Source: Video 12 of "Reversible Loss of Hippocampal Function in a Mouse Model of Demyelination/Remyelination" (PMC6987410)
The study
The authors feed mice the copper chelator cuprizone, which damages oligodendrocytes and demyelinates the brain, then return them to normal diet. They record hippocampal neurons of the same mice weekly, before, during and after the diet, through a window implanted over the hippocampus.

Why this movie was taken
It belongs to the series on the dentate gyrus (DG). From the file number and text it is probably the DG of a cuprizone-fed mouse (likely mouse 1) late in the normal-diet period, around day 100 (diet given days 0-53); no caption for this file was available, so region, mouse and day are not certain. Thy1-jRGECO1a line 8.31 transgenic, lightly anaesthetised, spontaneous activity. Single greyscale panel: two-photon image of the red calcium indicator jRGECO1a, mostly in projection neurons, brighter when calcium rises; signal is mainly cytosolic, so nuclei look dark. Printed clock 0.20 to 199.73 s; no scale bar.

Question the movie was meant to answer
How much spontaneous calcium activity do the neurons in this field show at this stage, and in how many cells?

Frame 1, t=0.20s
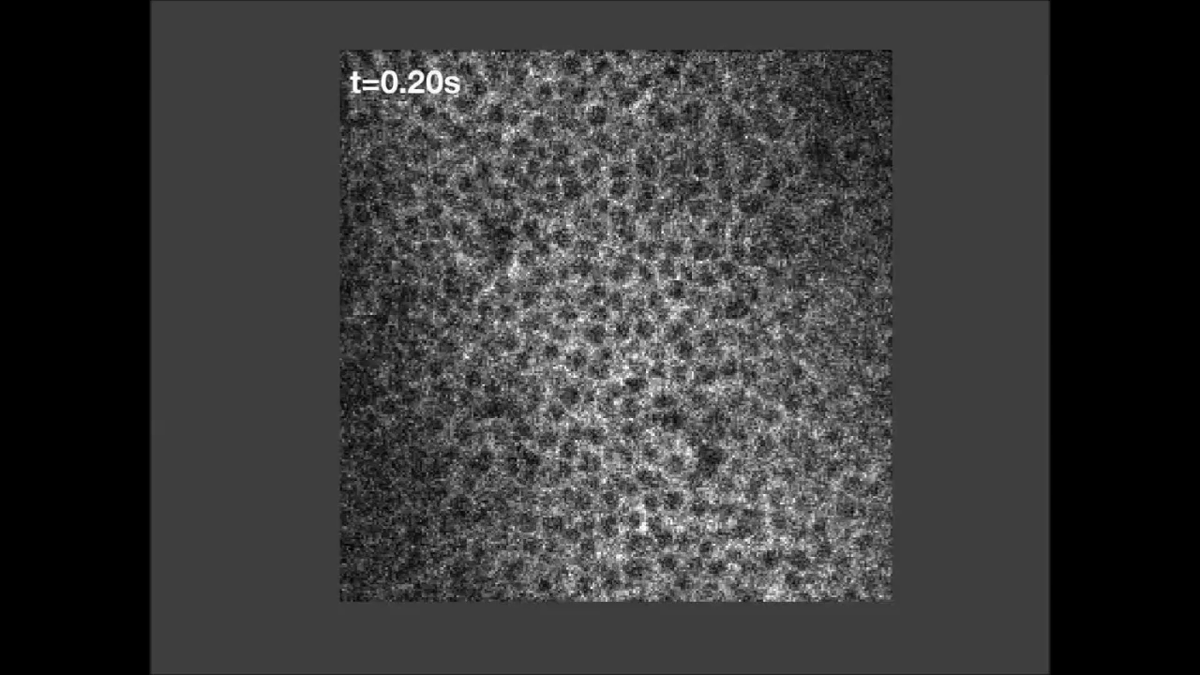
The field is most likely the granule cell layer of the dentate gyrus, where small neurons pack almost wall to wall: jRGECO1a fills their thin cytoplasm and leaves each nucleus as a dark hole, giving a honeycomb of hundreds of cells. Such packing fits granule cells, although the region is not certain. The honeycomb fades toward the flanks, probably because the curved layer leaves the focal plane or the window's illumination falls off there.

Granule cells receive entorhinal input on their dendrites and relay it through mossy fibres to CA3. In other work they fire very sparsely, held down by a negative resting potential and strong inhibition from local interneurons. When one fires a burst, voltage-gated channels admit calcium, and the indicator should brighten its cytoplasmic ring quickly, then fade over a second or so. The recording asks how many cells do this spontaneously, probably weeks after cuprizone ended, when remyelination could have changed the circuit's excitability.

At this moment the population looks near rest: the rings share a similar dim signal, and no soma clearly outshines its neighbours. A few small bright patches between nuclei could be active cytoplasm, neurites, strongly expressing cells or noise; only their change over time can tell.

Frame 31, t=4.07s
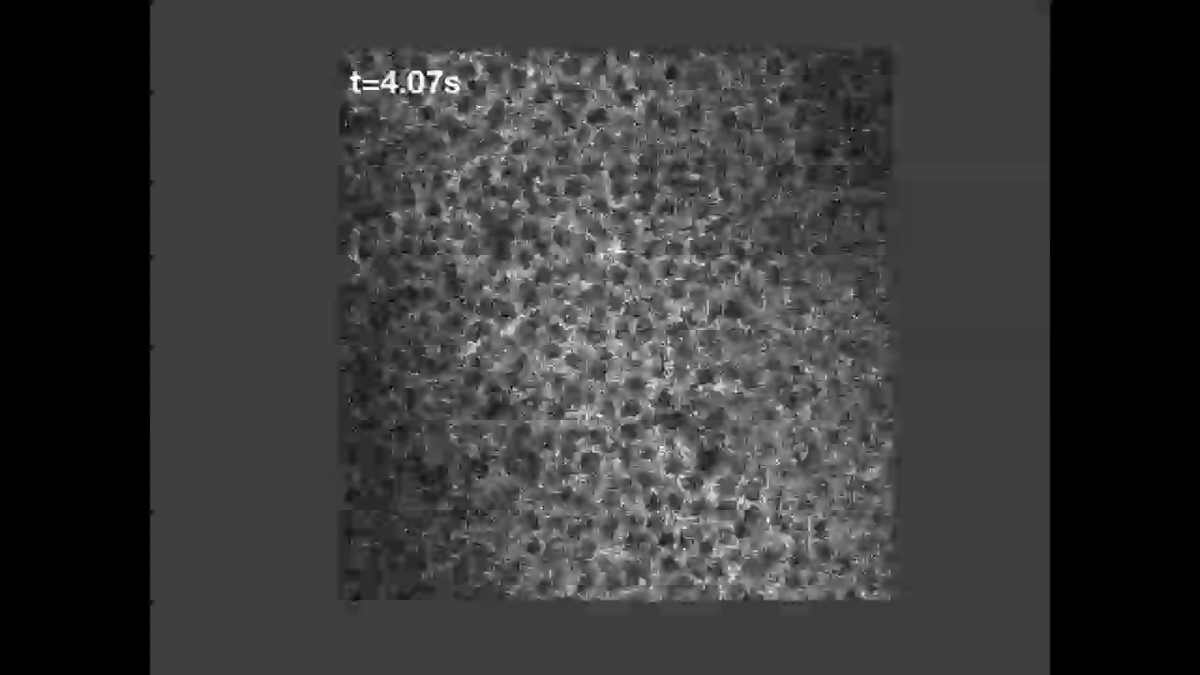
Most granule cells stay near rest through these four seconds, but a few small brief calcium rises are probably already present. At about 1.4 s jRGECO1a lights a compact spot between nuclei and fades over the next second, a quick rise and slower fall that fits a transient better than noise. A patch that was bright in the opening image also fades within about a second. Now another spot between nuclei has begun to brighten. None outlines a whole cytoplasmic ring, so each could be a cytoplasmic cap, a proximal dendrite or, less likely, noise.

No group of neighbours rises together, so there is no sign of a synchronous burst. Sparse firing under strong inhibition would look like this, although light anaesthesia could also dampen entorhinal drive. Single spikes may be too weak to detect, and video compression smooths the later frames of this stretch, so silent cells had no large calcium rise rather than no spikes.

A few dark gaps wider than one nucleus stay in place among the cells. They are probably capillaries or cells lacking the indicator, and their stability shows the tissue has barely moved.

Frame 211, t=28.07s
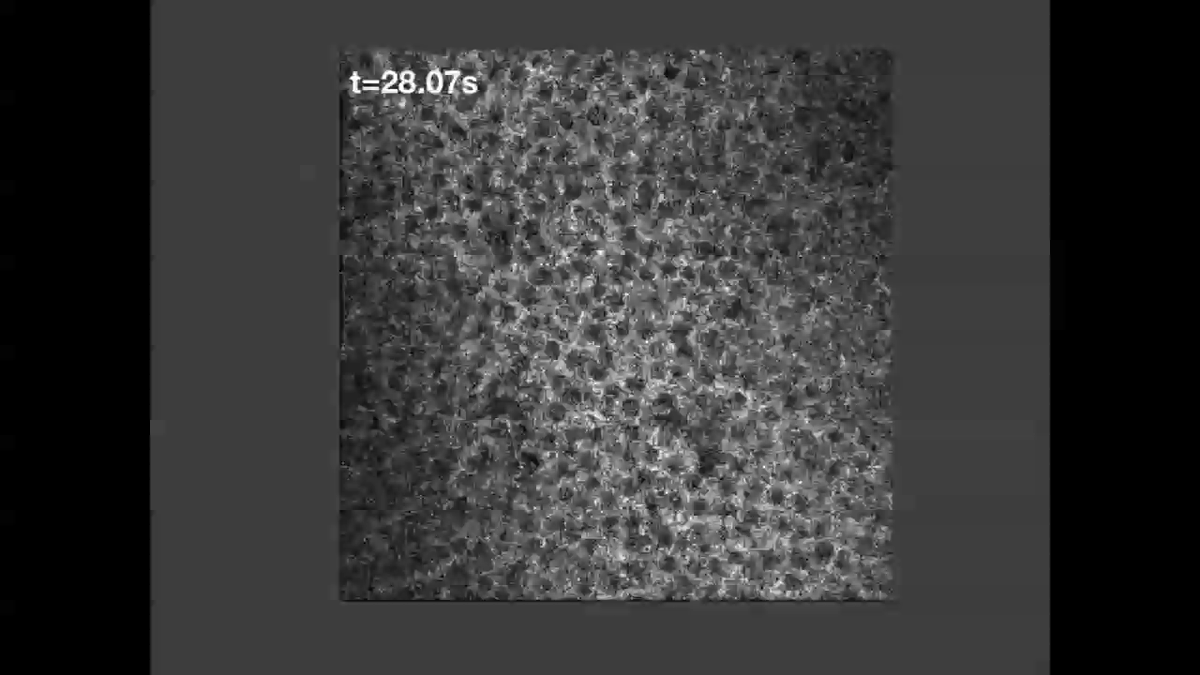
Granule cells fire repeatedly in this stretch, one or two at a time, and each calcium rise clears within a second or two. The spot that had begun to brighten at 4.1 s peaks at about 4.6 s and fades over the next second and a half, the first convincing transient. Another compact spot follows at 5.4 s, a broader patch at the edge of the field at about 8 s, and a further spot at about 13 s. A burst would do this: voltage-gated channels admit calcium, jRGECO1a brightens, then pumps and buffers remove the calcium.

At about 24 s two cells far apart light within half a second. One is a compact spot near the edge of the field, with no dark nucleus, so the focal plane may cut the cell's cytoplasmic cap or a thick dendrite. At about 27 s most of a cytoplasmic ring brightens around its spared nucleus in the dim flank, the clearest somatic pattern so far.

The cells around each active one do not rise with it. Activity is therefore isolated rather than spreading, as expected where inhibition keeps granule cells sparse. The layer is back near rest by 28 s.

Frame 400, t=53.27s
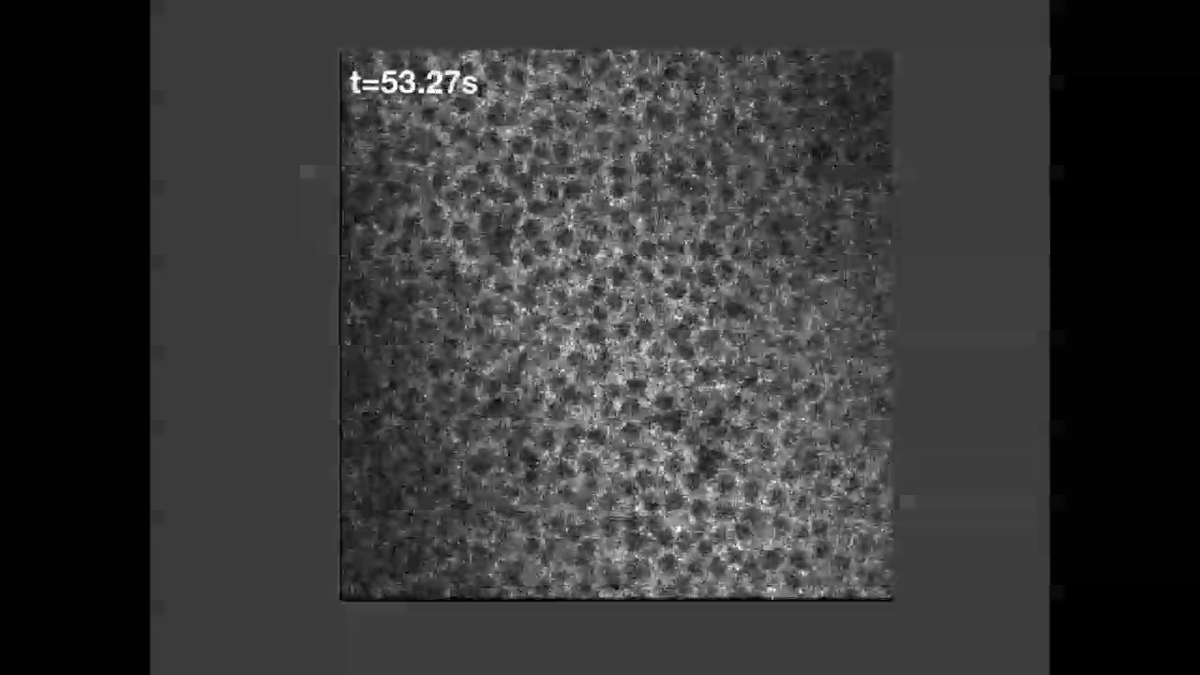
A granule cell fires at about 37.3 s and gives the clearest transient so far: jRGECO1a doubles around a whole cytoplasmic ring within 0.4 s, the nucleus stays dark, and half the rise is lost in roughly 0.6 s. Another cell lights its ring at about 42 s, but builds for nearly a second before it falls, as several bursts in a row would do.

Other events are more compact. Two spots less than two cell widths apart light one after the other at 34 and 35 s; shared input or chance could time them, and the sequence alone does not show spread. At 40 s a strong rise curves around a nucleus bordering a persistent dark gap. At about 45 s two sites several cells apart, near the printed clock, brighten together and fade.

Some cells fire more than once. The edge spot seen at 24 s lights again at 46 s, and one flank cell brightens at both 37 and 41 s. Most of the hundreds of cells never visibly brighten, which fits strong inhibition with effective input reaching only a few. The layer is back near rest by 53 s.

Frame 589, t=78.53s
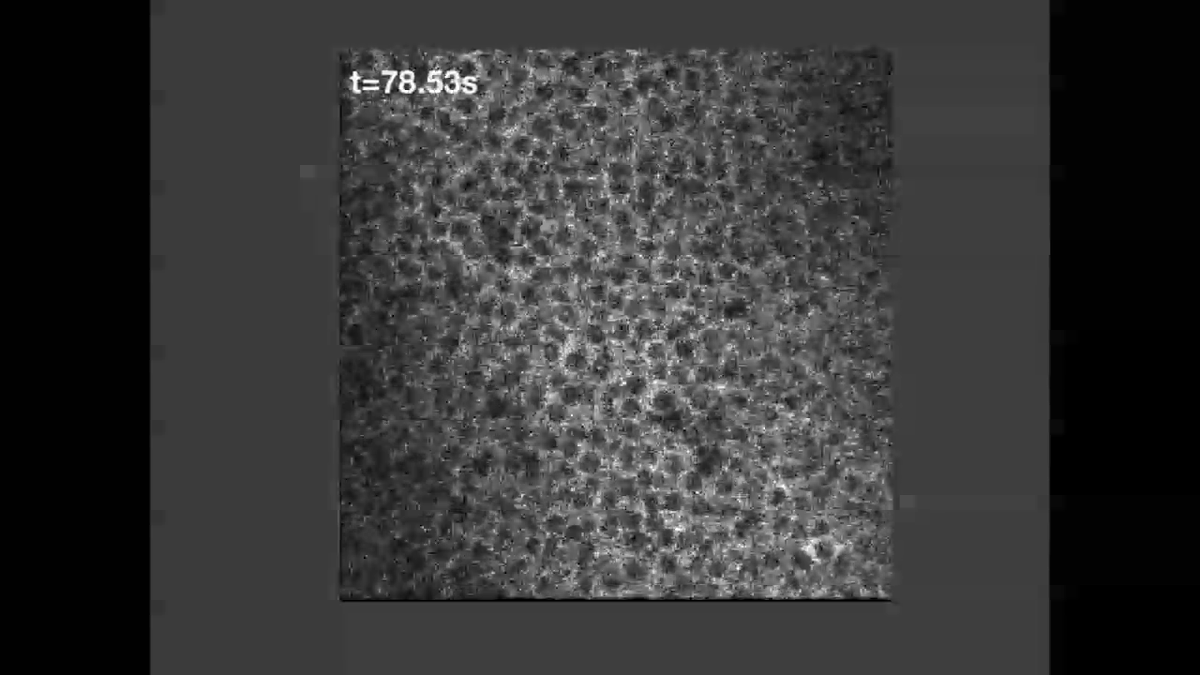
Granule cells keep firing one or a few at a time, and some of them fire again. At about 65 s jRGECO1a nearly doubles around a complete cytoplasmic ring and fades over about a second, an unmistakable somatic calcium rise. At 54 s another whole ring lights, and it is the same cell that was active at 42 s. The soma-sized patch that brightens in the middle of the layer at 57 s lights again at 70 s, so it is probably one neuron receiving effective input twice, rather than two.

Smaller events appear in the flanks at about 63 s and at 66.6 s. At 75 s a compact spot beside a persistent dark gap stays bright for over a second. Now, near the edge of the field, the indicator brightens in cytoplasm wedged between dark nuclei; the packing is too tight to tell whether one cell or two adjacent cells fired.

Most cells stay dim and no brightening passes from an active cell to those touching it. Strong inhibition with occasional effective input, perhaps entorhinal, still fits, but firing is now concentrated in some cells more than once rather than always moving to new ones.

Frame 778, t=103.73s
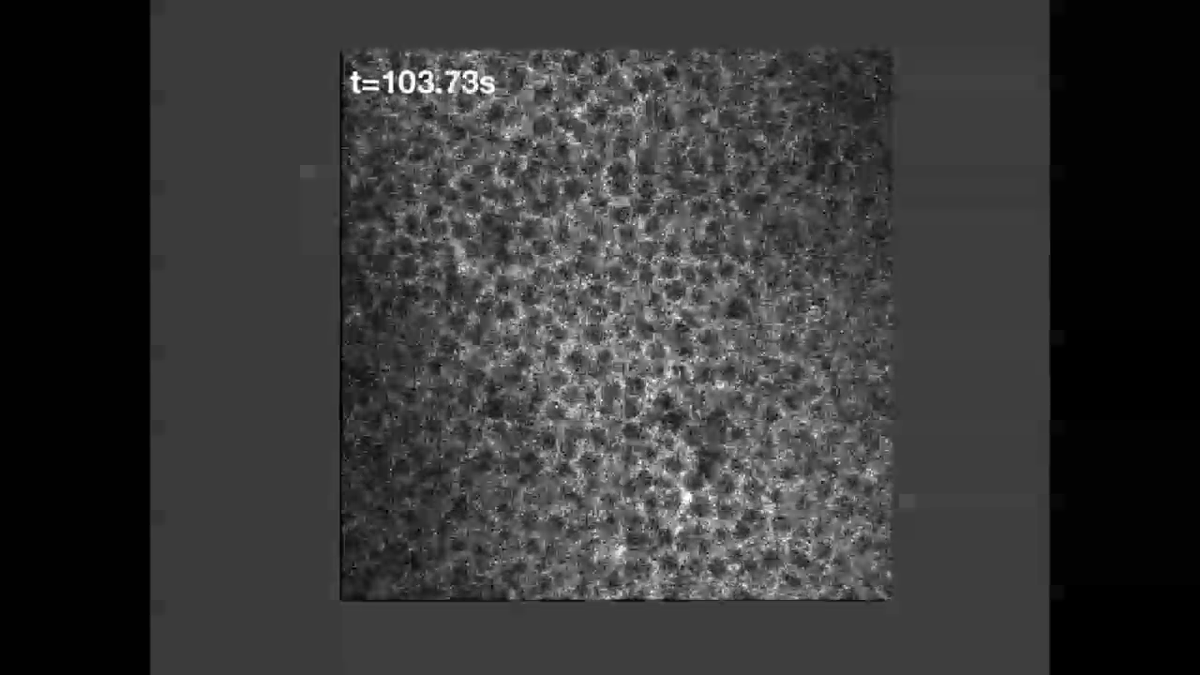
Several granule cells fire within about a second just before this moment, and one beside a persistent dark gap is still bright. Its compact spot rises over the last second and continues as a thinner strip between dark nuclei, perhaps its proximal dendrite or cytoplasmic rim, or a tightly packed neighbour. A few cells away, the weaker spot is the tail of a stronger rise at 102.5 s. At least three more sites light at about 103 s, widely separated. Shared entorhinal input could time them, but so could chance.

Earlier, the cell that lit its whole ring at 65 s does so again at about 88.5 s, so this neuron is clearly excitable and not a one-off responder. One rim near the printed clock brightens at 79.4 s and again about a second later, as two successive bursts would do. Single compact events occur at 82.6, 84.6, 87.6 and 90 s, each gone within a second or so. From about 91 to 101 s the layer is nearly quiet.

The patch active at 78.5 s is dim again, which supports a true transient. Activity remains sparse, with neighbours of active cells staying dim.

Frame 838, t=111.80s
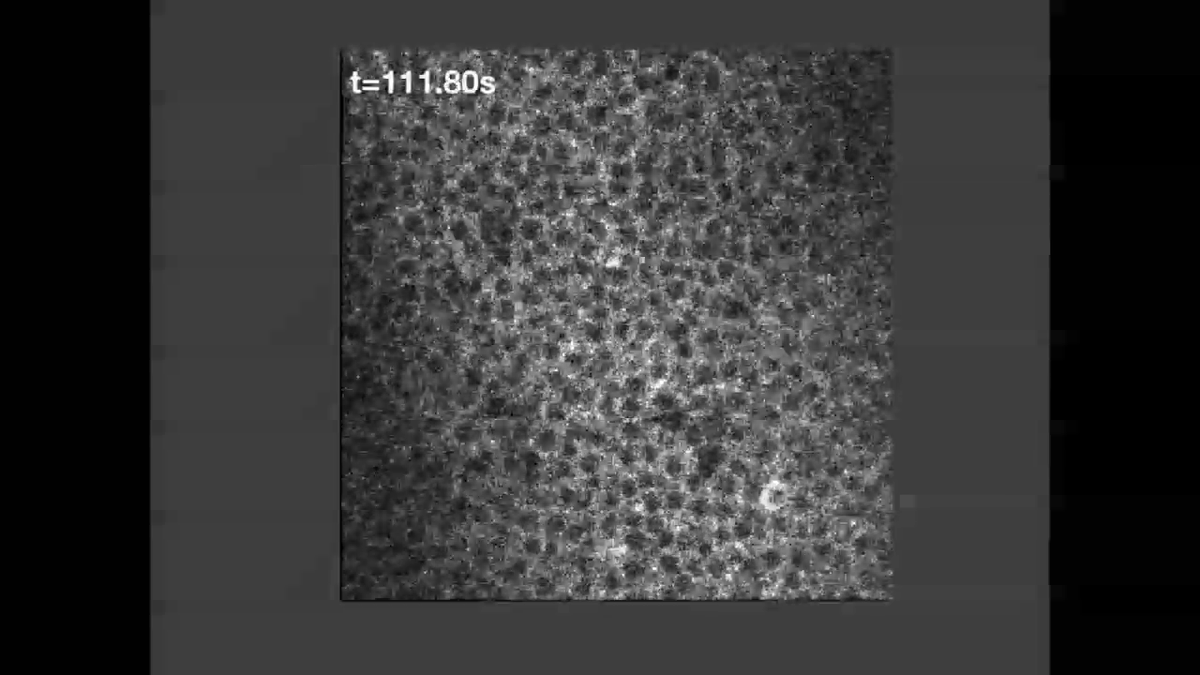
A granule cell fires now, and jRGECO1a lights most of the cytoplasmic ring around its dark nucleus. The ring was at baseline less than half a second earlier, as expected when a burst opens voltage-gated channels and calcium floods a thin cytoplasm. It is another full somatic event like those at 37, 65 and 88.5 s, in a different cell. A compact spot far across the layer is also bright, having risen at about 111.4 s, and may be a second cell; the cells between do not rise, so nothing spreads. The site that lit strongly at 102.5 s near the edge of the field is raised again, more weakly, probably the same neuron firing once more.

The cell beside the dark gap at 104 s is already dim by 105 s, so its calcium cleared within about a second.

Between these moments, a compact spot lights at 106.2 s and fades over a second, a partial ring appears at 108.2 s, and another at 110.2 s around a nucleus near a different dark gap. These sites differ, and activity remains sparse and scattered.

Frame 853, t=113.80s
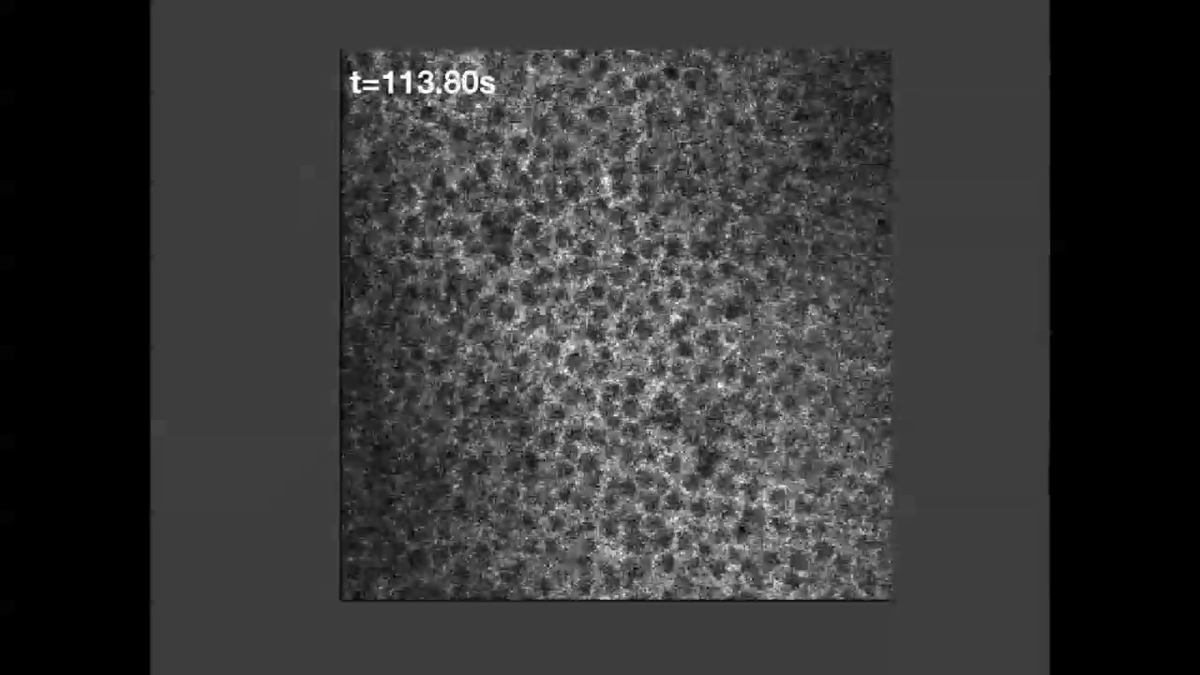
The granule cell that lit its ring is clearing its calcium. jRGECO1a reaches about 1.5 times its resting level around the spared nucleus at 112.2 s, loses half of that rise by about 113.0 s and is near baseline now. A brief burst followed by pumping and buffering would give this fall. In the cortex of this mouse line the indicator itself decays by half in about 0.14 s (PMC6181368), so the slower fall here probably reflects lingering calcium or further spikes, or time averaging in the recording, rather than slow unbinding. The cells touching the active one never rise, so its firing did not visibly recruit neighbours.

A patch near the edge of the field, also bright at 111.8 s, flickers on until about 113.0 s and is then dim; it occupies the site that lit at 102.5 s, so a repeatedly active neuron is likely. The compact spot far across the layer is already fading at 112.2 s and gone soon after, a faster fall but still that of a brief transient.

A small spot elsewhere in the layer has just brightened, and one moment cannot yet separate it from noise.

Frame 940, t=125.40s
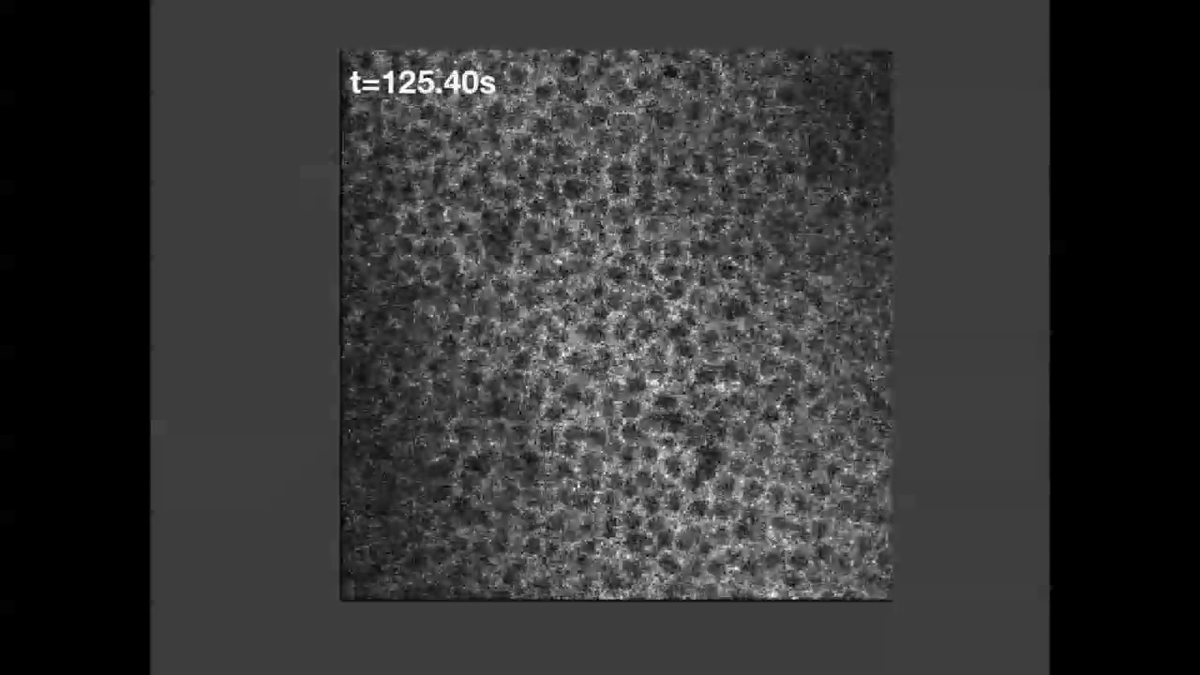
Granule cells fire in one of the denser stretches so far, with at least seven sites lighting between about 115.4 and 118.6 s. Two are whole or nearly whole cytoplasmic rings around dark nuclei: at 117 s in the dimmer side of the layer, and at about 118.2 s toward the opposite flank. In each, jRGECO1a rises to about 1.7 times baseline and fades over about a second, as a somatic burst should. A partial ring at 116 s is the cell that brightened weakly at 27 s, and another curved rim lights in the dim flank at 117.8 s. The sites are scattered and their neighbours stay dim, so even this cluster looks like separate cells firing close in time, by chance or shared input, rather than spread.

At about 123 s three more sites brighten: a half ring, a compact patch several cells away, and the soma-sized patch already active at 57 and 70 s. All are dim again by 125.4 s.

A compact spot two or three cells from a dark gap lights at 115.4 s. The small spot seen at 113.8 s is still visible at 114.2 s and then fades, so it was probably a weak transient.

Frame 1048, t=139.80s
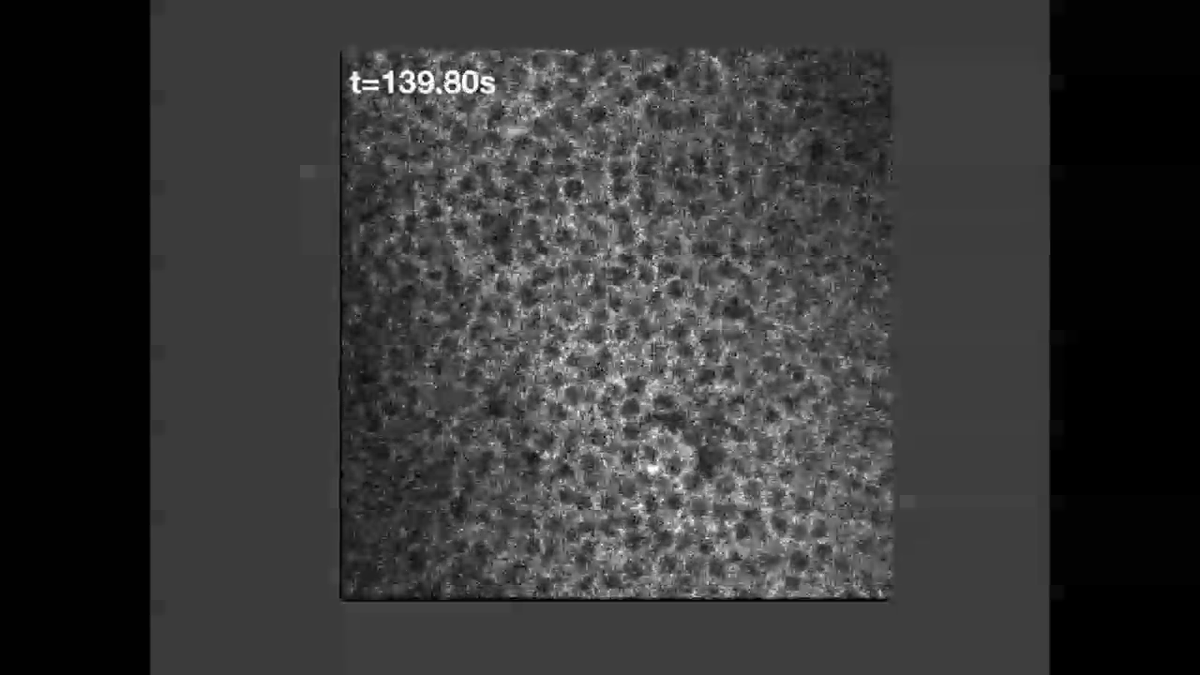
Granule cells keep firing singly or in small groups, and some of those active are cells seen before. The strongest rises come at about 131.8 s, when jRGECO1a lights a compact spot already active at 84.6 s and falls again within half a second, and at 137 s, when a cell in the dim flank stays bright for more than a second, perhaps through a train of bursts. A partial ring at 137.8 s belongs to the cell that brightened at 27 and 116 s.

Now a compact spot two or three cells from a persistent dark gap is bright, having risen only within the last half second. It lies within about one cell width of the spot seen at 115.4 s, so the same neuron or its immediate neighbour has probably fired again.

Earlier, a spot lights in the dim flank at 126.6 s, and a partial ring at about 127.6 s. A narrow strip between nuclei peaks at about 129.8 s and falls within a second; its shape suits a proximal dendrite or a rim seen edge-on. A weak ring follows at 133.4 s.

Activity remains sparse and does not spread to the cells touching an active one.

